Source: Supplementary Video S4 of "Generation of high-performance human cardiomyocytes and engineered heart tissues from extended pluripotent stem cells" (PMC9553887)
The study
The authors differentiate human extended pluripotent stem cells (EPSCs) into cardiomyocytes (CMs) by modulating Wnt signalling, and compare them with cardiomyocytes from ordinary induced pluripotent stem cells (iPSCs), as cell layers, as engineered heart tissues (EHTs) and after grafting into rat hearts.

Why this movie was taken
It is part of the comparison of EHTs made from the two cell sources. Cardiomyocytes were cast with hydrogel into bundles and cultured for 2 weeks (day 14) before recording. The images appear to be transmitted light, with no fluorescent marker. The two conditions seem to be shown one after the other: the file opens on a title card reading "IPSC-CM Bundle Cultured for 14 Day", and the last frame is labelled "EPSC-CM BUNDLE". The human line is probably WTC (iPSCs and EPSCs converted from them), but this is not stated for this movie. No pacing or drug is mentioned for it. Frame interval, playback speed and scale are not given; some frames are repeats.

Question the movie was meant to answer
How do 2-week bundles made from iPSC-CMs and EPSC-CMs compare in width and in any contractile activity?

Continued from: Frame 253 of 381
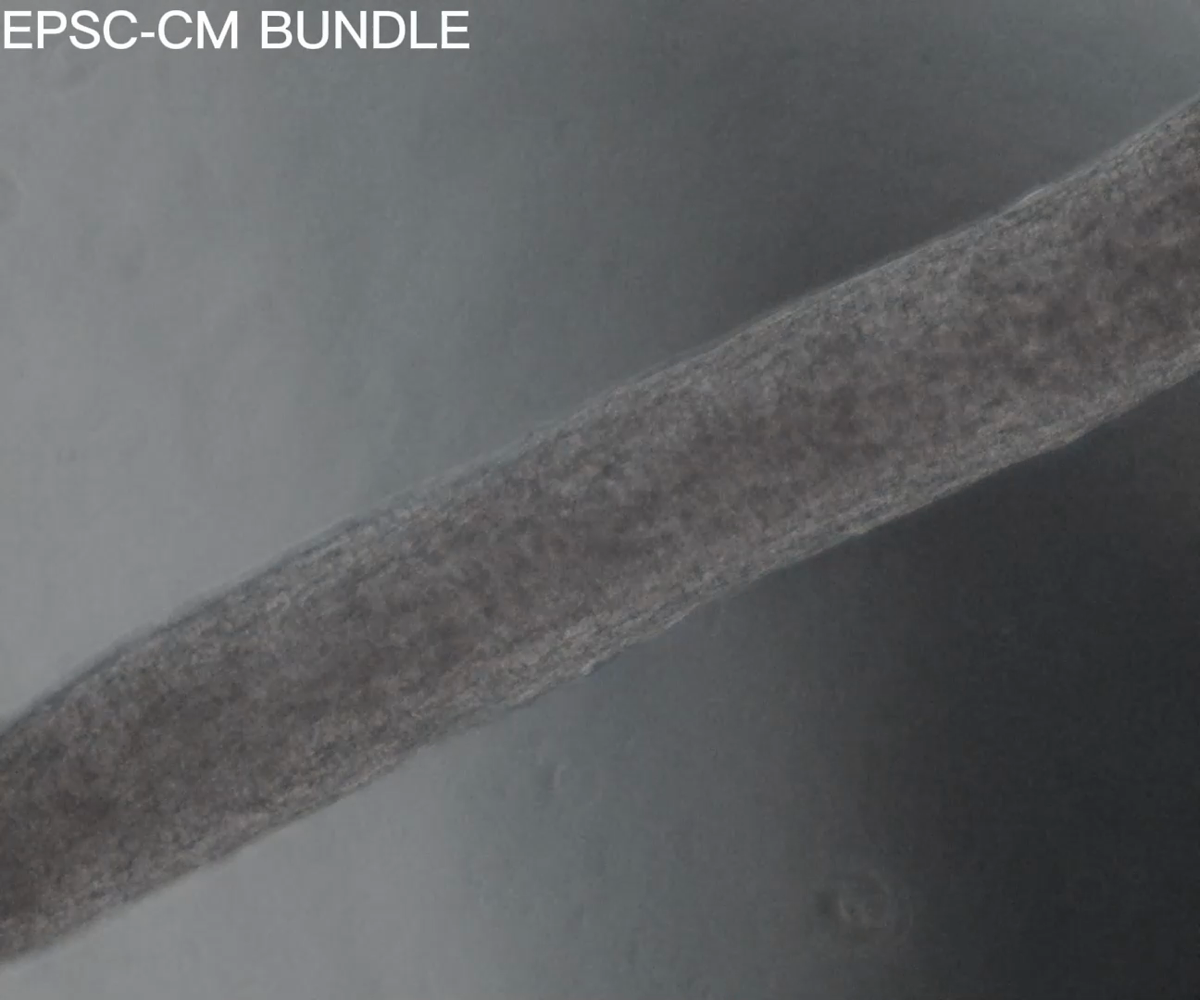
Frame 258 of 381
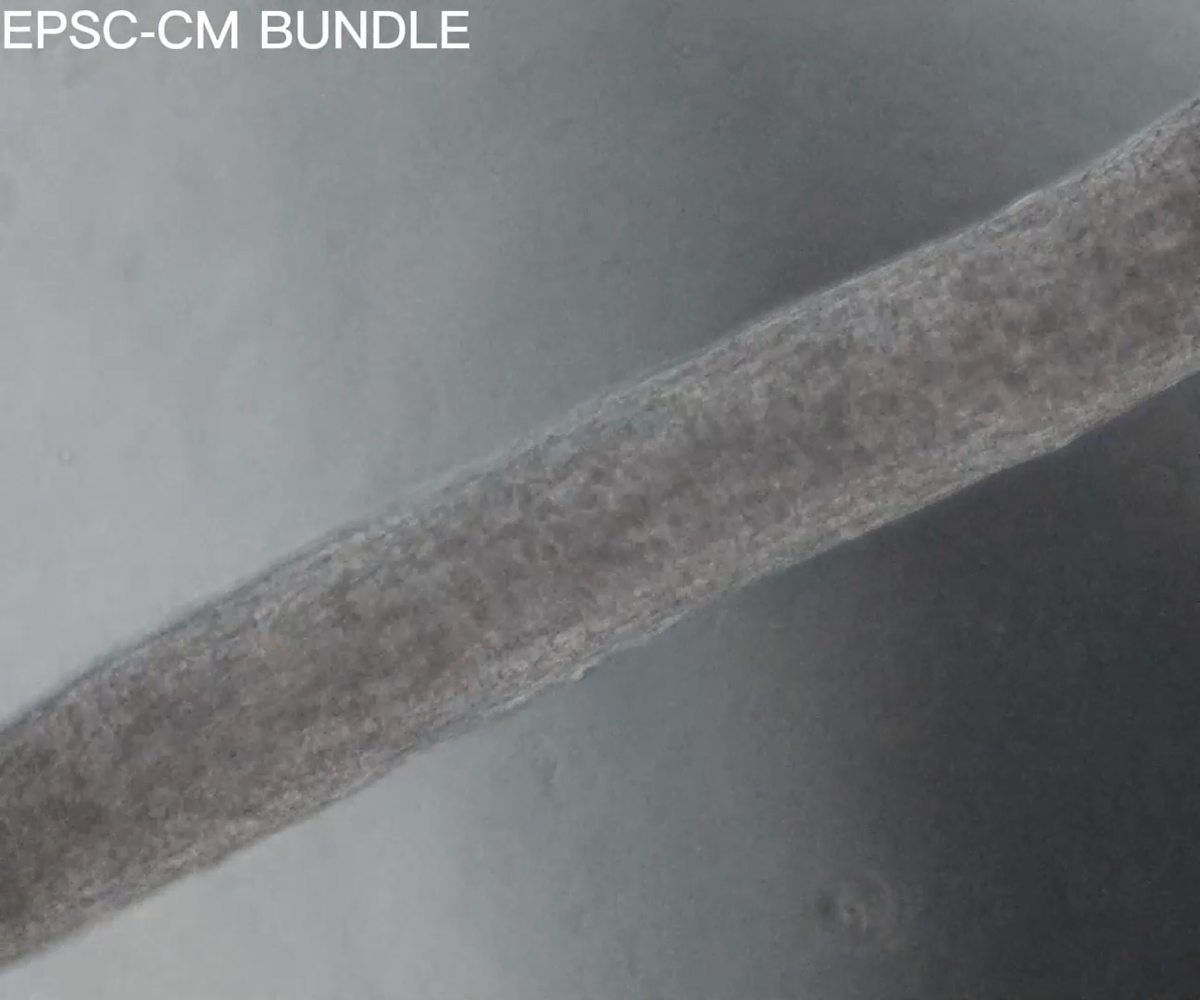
The EPSC-CM bundle rests for most of this interval and then starts another beat in its last frame. The lower tuft, the opposite notch and the mottling between them hold still, then all step away from the notch end by about four to five percent of the cord's width, while debris in the medium stays put. The brightening is the video's fade.

The step comes about 24 frames after the previous onset. After a pause at one stable resting position, such an abrupt start is what a newly fired action potential would produce as calcium release begins in the coupled myocytes.

At this first moment the landmarks nearer the tuft end move very slightly more than those toward the notch end, so the visible segment is drawn out by about 0.2 percent rather than shortened. That suggests it is first pulled by tissue beyond the tuft end that contracts earlier or against a lighter load. A difference this small is only a hint on its own.

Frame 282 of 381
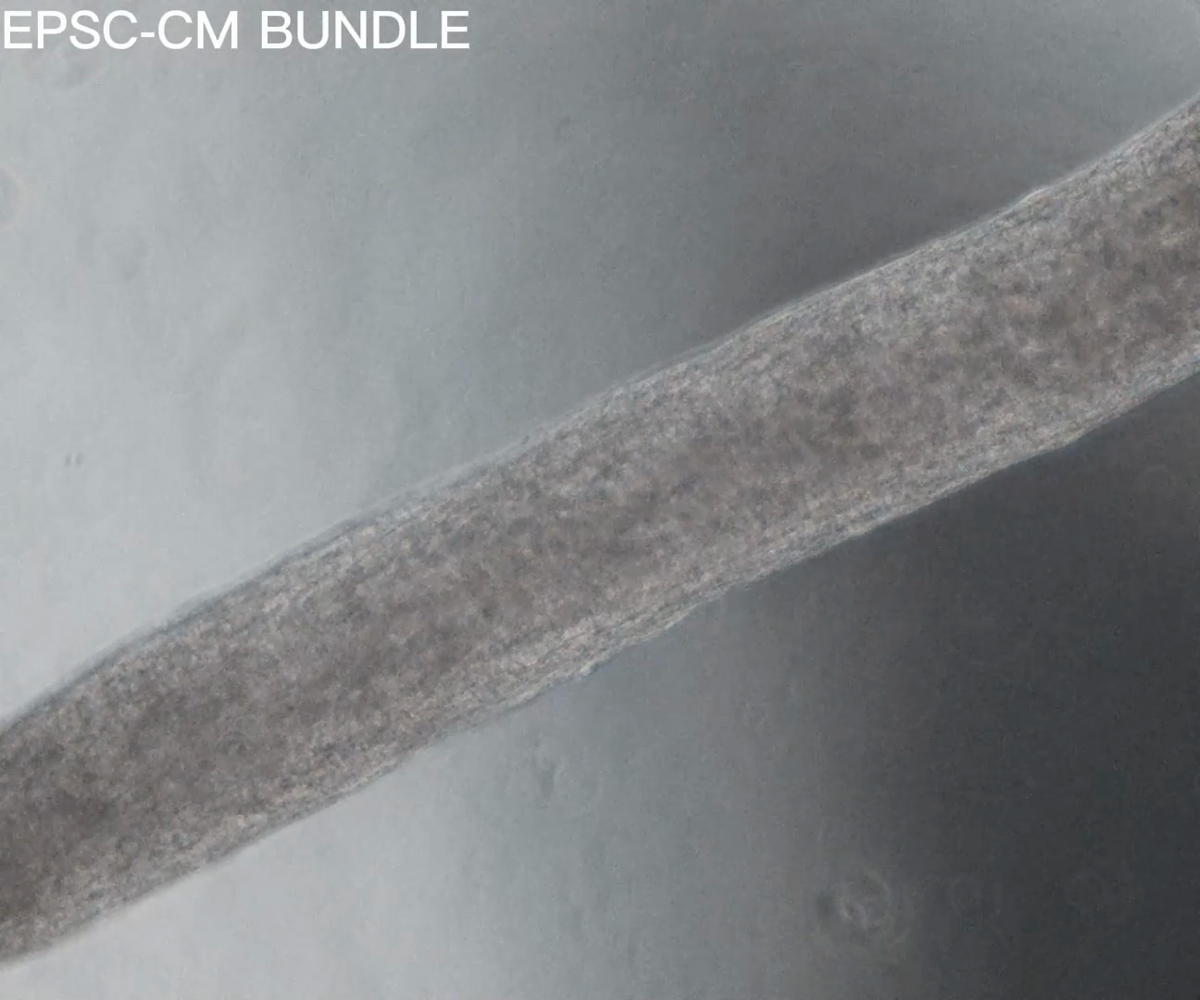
The EPSC-CM bundle completes a whole beat: its cells contract, relax and then rest. Within about two frames of the onset the notch is carried away from the notch end by roughly a fifth of the cord's width and the tuft by about an eighth. The segment then reverses, crosses its resting place, reaches about a sixth of the width toward the notch end at the tuft, and glides back to rest over some ten frames. Debris in the medium barely moves, so the tissue itself is moving.

The notch end travels farther than the tuft end in the opening pull, so the visible segment truly shortens, by about four percent at its peak, and thickens by about one percent, as contracting muscle of nearly constant volume should. The rapid start fits near-synchronous calcium release in coupled myocytes.

When the cord lies farthest toward the notch end, shortening has fallen to a few tenths of a percent. The segment has then mostly relaxed and is being carried, probably by a stretch beyond the notch end that lets go later. The slow glide fits calcium removal, cross-bridge detachment and recoil.

By contrast the iPSC-CM segment shortened by about 0.3 percent, but compliance or anchoring could differ, so greater force is not shown.

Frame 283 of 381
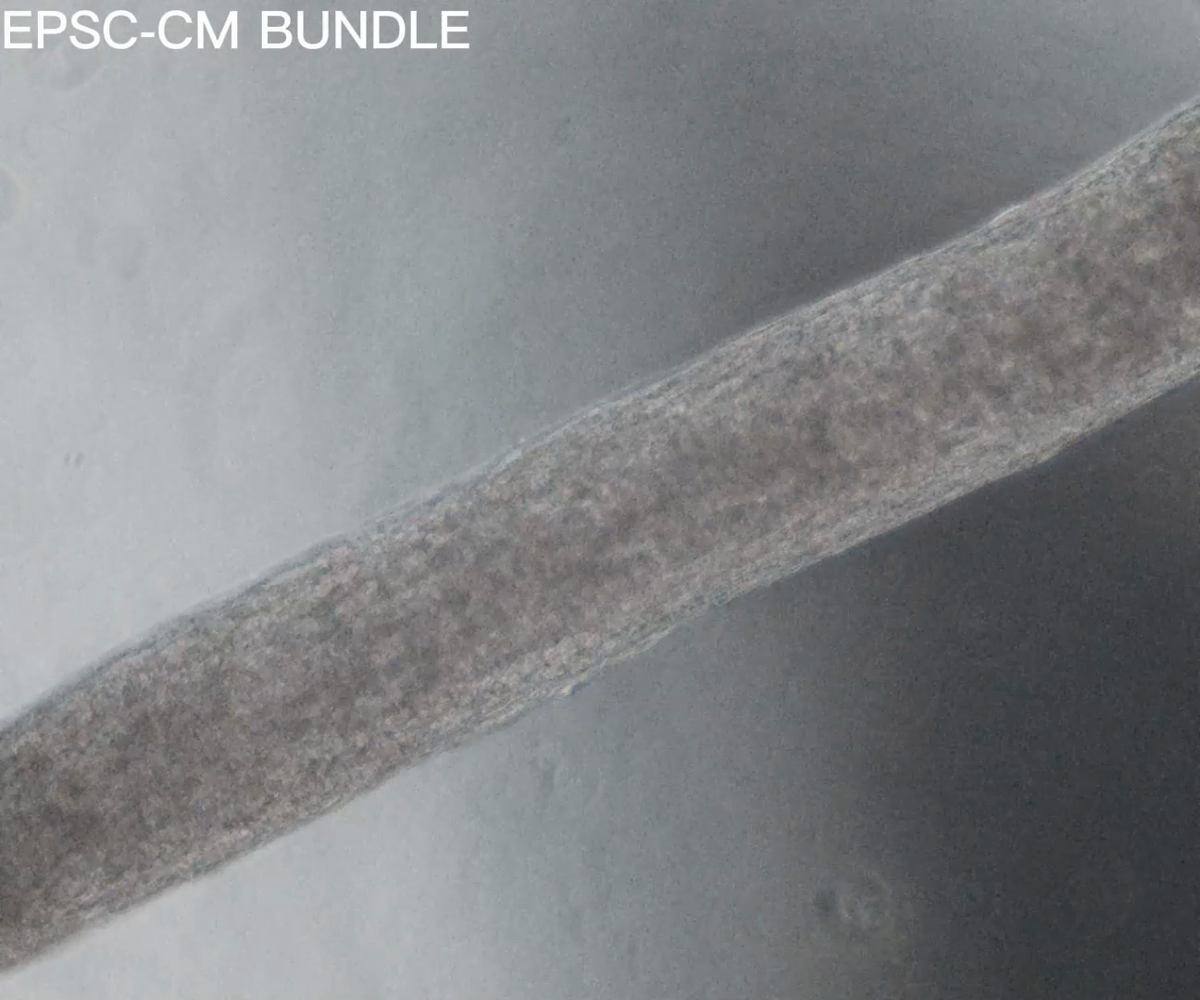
The EPSC-CM bundle starts its next contraction. Between one frame and the next, the lower tuft slides lengthwise from rest, away from the notch end, by about an eighth of the cord's width, while debris in the medium stays put. The onset comes about 24 frames after the last, so the beats are evenly spaced. That abrupt start fits an action potential spreading through gap junctions, so that calcium release and cross-bridge cycling begin nearly together in many myocytes. With no pacing mentioned, the beat is probably spontaneous.

Landmarks beyond the tuft move the same way, the one on the upper margin by slightly more. Over the whole visible stretch this amounts to about one percent shortening with slightly less than one percent thickening, above the measurement error, so the segment's own myocytes are already contracting as well as being carried along.

Relaxation is not yet seen, and force remains unknown.

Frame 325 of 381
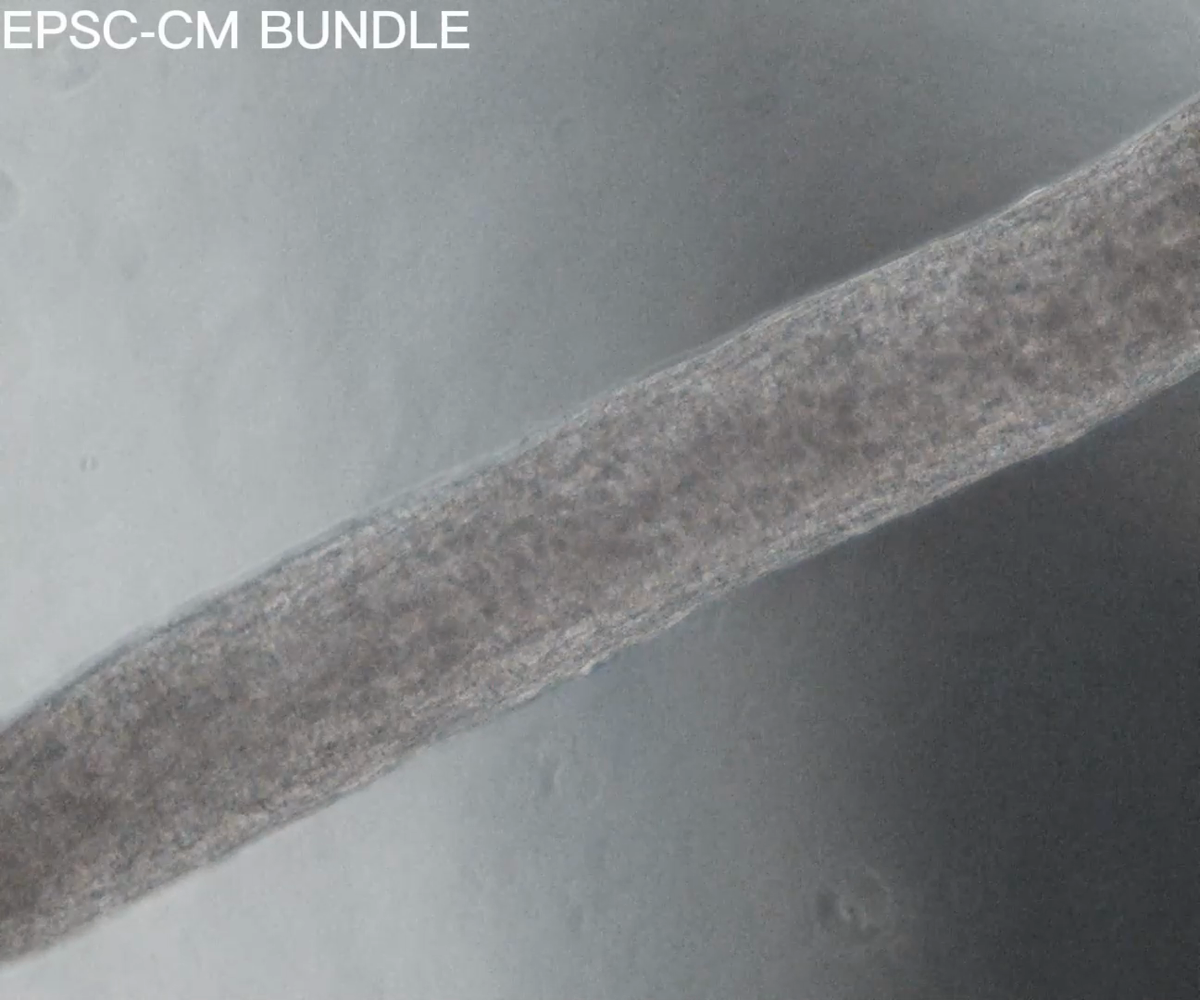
The EPSC-CM bundle finishes the beat under way and goes through another complete one, starting near frame 307, so it beats regularly, about every 24 frames. Both beats follow the same course. The segment is pulled away from the notch end, by up to about a fifth of the cord's width at the notch, reverses within two to three frames, passes rest to about a sixth of the width toward the notch end at the tuft, and glides back to rest. By the current frame it is at rest, and the larger debris has not moved.

During the opening pull the visible segment shortens by about three to four percent and thickens by about one to two. By the time it lies farthest toward the notch end it is almost back at resting length. Passive overshoot fits poorly, since medium and matrix should damp it. More likely, a stretch toward the tuft end pulls first, this segment contracts with it, and a stretch beyond the notch end relaxes last, through conduction delay, uneven calcium clearance or unequal load.

The even spacing favours one dominant spontaneous pacemaker. Force remains unmeasured.

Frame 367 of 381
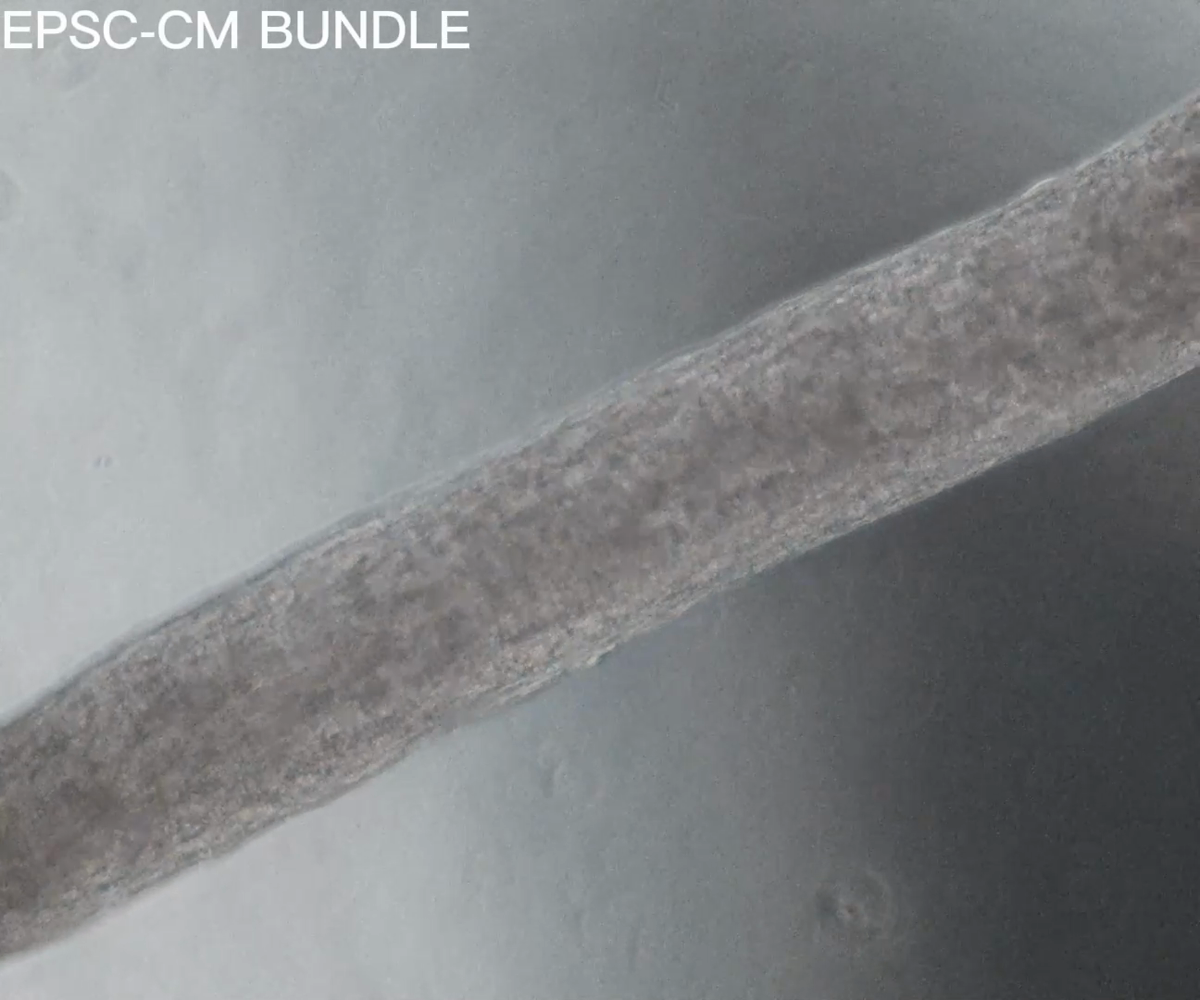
The EPSC-CM bundle beats twice more, near frames 331 and 356, at the same spacing of 24 to 25 frames, and both beats show both phases. The tuft and notch slide away from the notch end, cross their resting place toward it, and glide back. After the first beat they come fully to rest; at the current frame the second is still relaxing, with the tuft displaced toward the notch end by about a twentieth of the cord's width. The larger debris stays put.

The away-then-toward order is now the same in every beat, which favours a fixed activation or relaxation sequence: coupled myocytes toward the tuft end probably pull first, and the stretch beyond the notch end holds on longest.

During the first of these beats' opening pull the notch moves farther than the tuft, and the segment between shortens by up to about four percent, while thickening by about one percent. Recurrence without mentioned pacing supports spontaneous beating. Resting width remains nearly a fifth of the field. The motion and the strain exceed those of the iPSC-CM cord, but load and stiffness leave relative force unresolved.

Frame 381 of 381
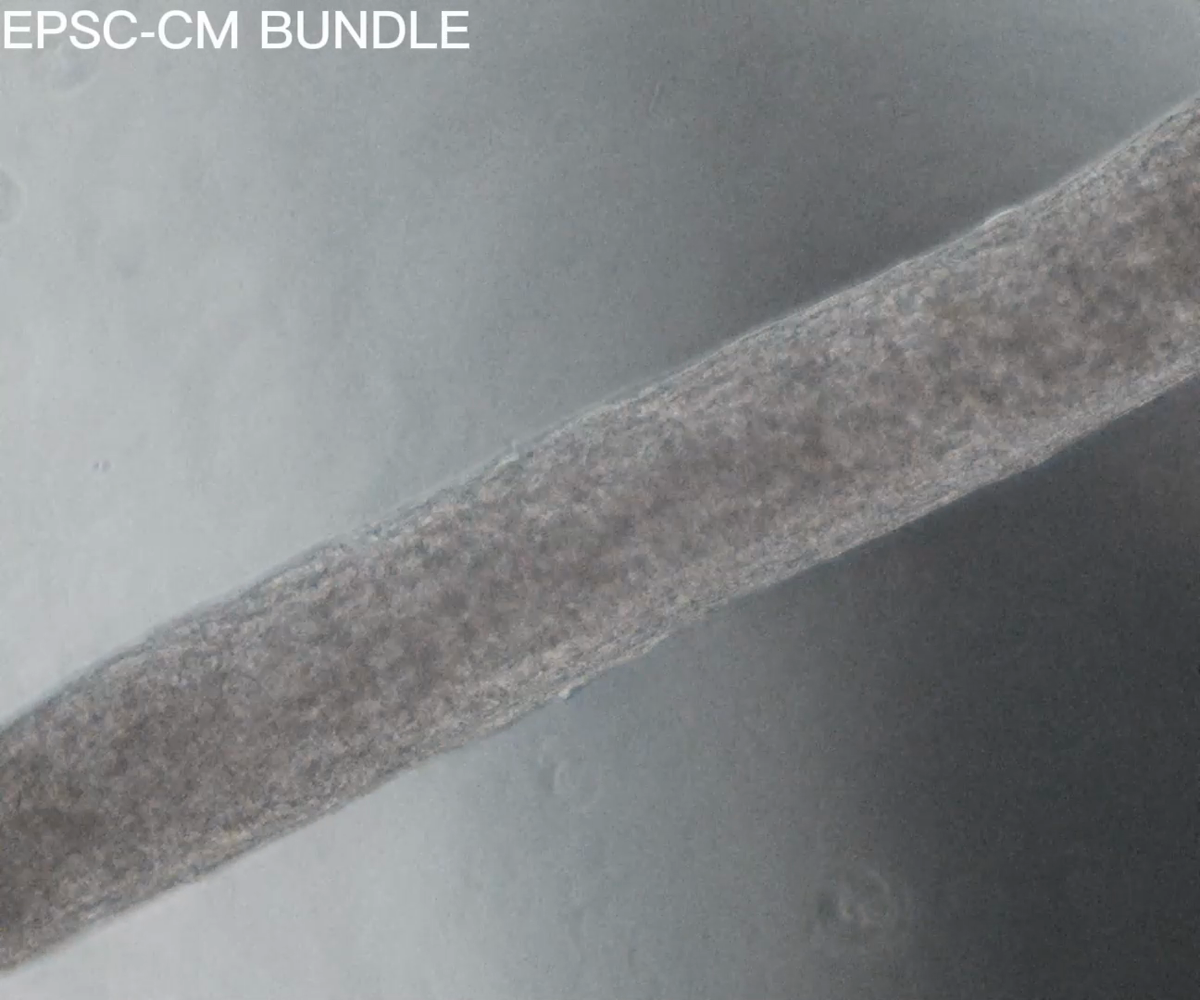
The EPSC-CM bundle finishes relaxing, rests, and then fires another beat just as the recording ends. The tuft and the notch settle the last short distance and hold still for about seven frames. In the last two frames both jump away from the notch end, the notch by nearly a fifth of the cord's width and the tuft by about an eighth, with a slight bow toward the tufted margin, while the larger debris stays put.

This is the opening direction of every earlier beat, again about 24 frames after the last onset. It supports a repeatable sequence in which coupled myocytes toward the tuft end pull first, perhaps because activation starts there or the load is lighter. Calcium release and cross-bridge cycling would account for the abrupt onset. The notch moves farther than the tuft, and the visible segment is already about 1.7 percent shorter and one percent thicker than at rest, so its own cells contract rather than merely being carried along.

In this pair the two cords have nearly the same width, if magnification matches, and both beat regularly at similar spacing. The EPSC-CM cord moves and shortens several times more. Load, stiffness and single examples leave relative force open.

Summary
Human cardiomyocytes from both sources held their hydrogel together as continuous cords by day 14, and both cords beat regularly. In such tissues generally, cells compact the matrix, junctions couple them, and calcium released after each action potential drives sarcomere shortening until calcium is cleared.

The iPSC-CM bundle (frames 46–195) made six small beats, starting near frames 57, 78, 101, 124, 146 and 169, with full rest between them; a seventh may start as the clip fades to black. Each beat bowed the cord toward the tufted side, then swung it slightly past rest lengthwise. The EPSC-CM bundle (from about frame 232) started seven beats, near frames 234, 258, 282–283, 307, 331, 356 and 380, the last cut off by the end of the file. In each of the six seen further, the cord slid first away from the notch end, then past rest toward it, then glided back. Debris in the medium stayed put in both clips, so the tissues themselves moved. Beating was probably spontaneous, since no pacing is mentioned.

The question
The movie answers this partly. Width does not separate the two: at rest, measured square to the axis (for example frames 120 and 352), both cords span nearly a fifth of the field, and any difference is no more than a few percent, which is within measurement error and depends on equal magnification.

Rate differs little. Onsets are 21–23 frames apart in the iPSC-CM clip and about 24 in the EPSC-CM clip, similar if both play at the same speed; frames cannot be converted to real time.

The size of the movement differs clearly. The iPSC-CM segment moved by about a twentieth of its width and shortened by about 0.3 percent (frames 103, 126, 148). The EPSC-CM segment moved by up to a fifth of its width and shortened by about four percent (frames 260, 284, 333), thickening by about one percent. One bundle of each kind, with unknown load, stiffness and anchoring, leaves force unranked.

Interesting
First, the EPSC-CM segment is pulled one way and then the other in every beat followed beyond its onset, and it has nearly regained its resting length while still displaced toward the notch end (frames 263, 287, 312, 336). A stretch beyond the notch end may relax later, or the load may be unequal. I am confident of the motion and unsure of the cause. Optical mapping of voltage and calcium along the whole bundle, with pacing at each end, would test it.

Second, the iPSC-CM cord follows a similar two-way loop on a smaller scale. This suggests that the loop comes from the geometry or sequence of activation in such bundles rather than from the cell source. My confidence is low to moderate. Imaging the whole bundle with its anchors would show which parts shorten first.

Third, the more than tenfold difference in local shortening could reflect stronger myocytes, a softer or slacker mount, or simply which stretch was filmed. Replicate bundles on matched posts, with force, stiffness, cell number and sarcomere alignment measured, would separate these.

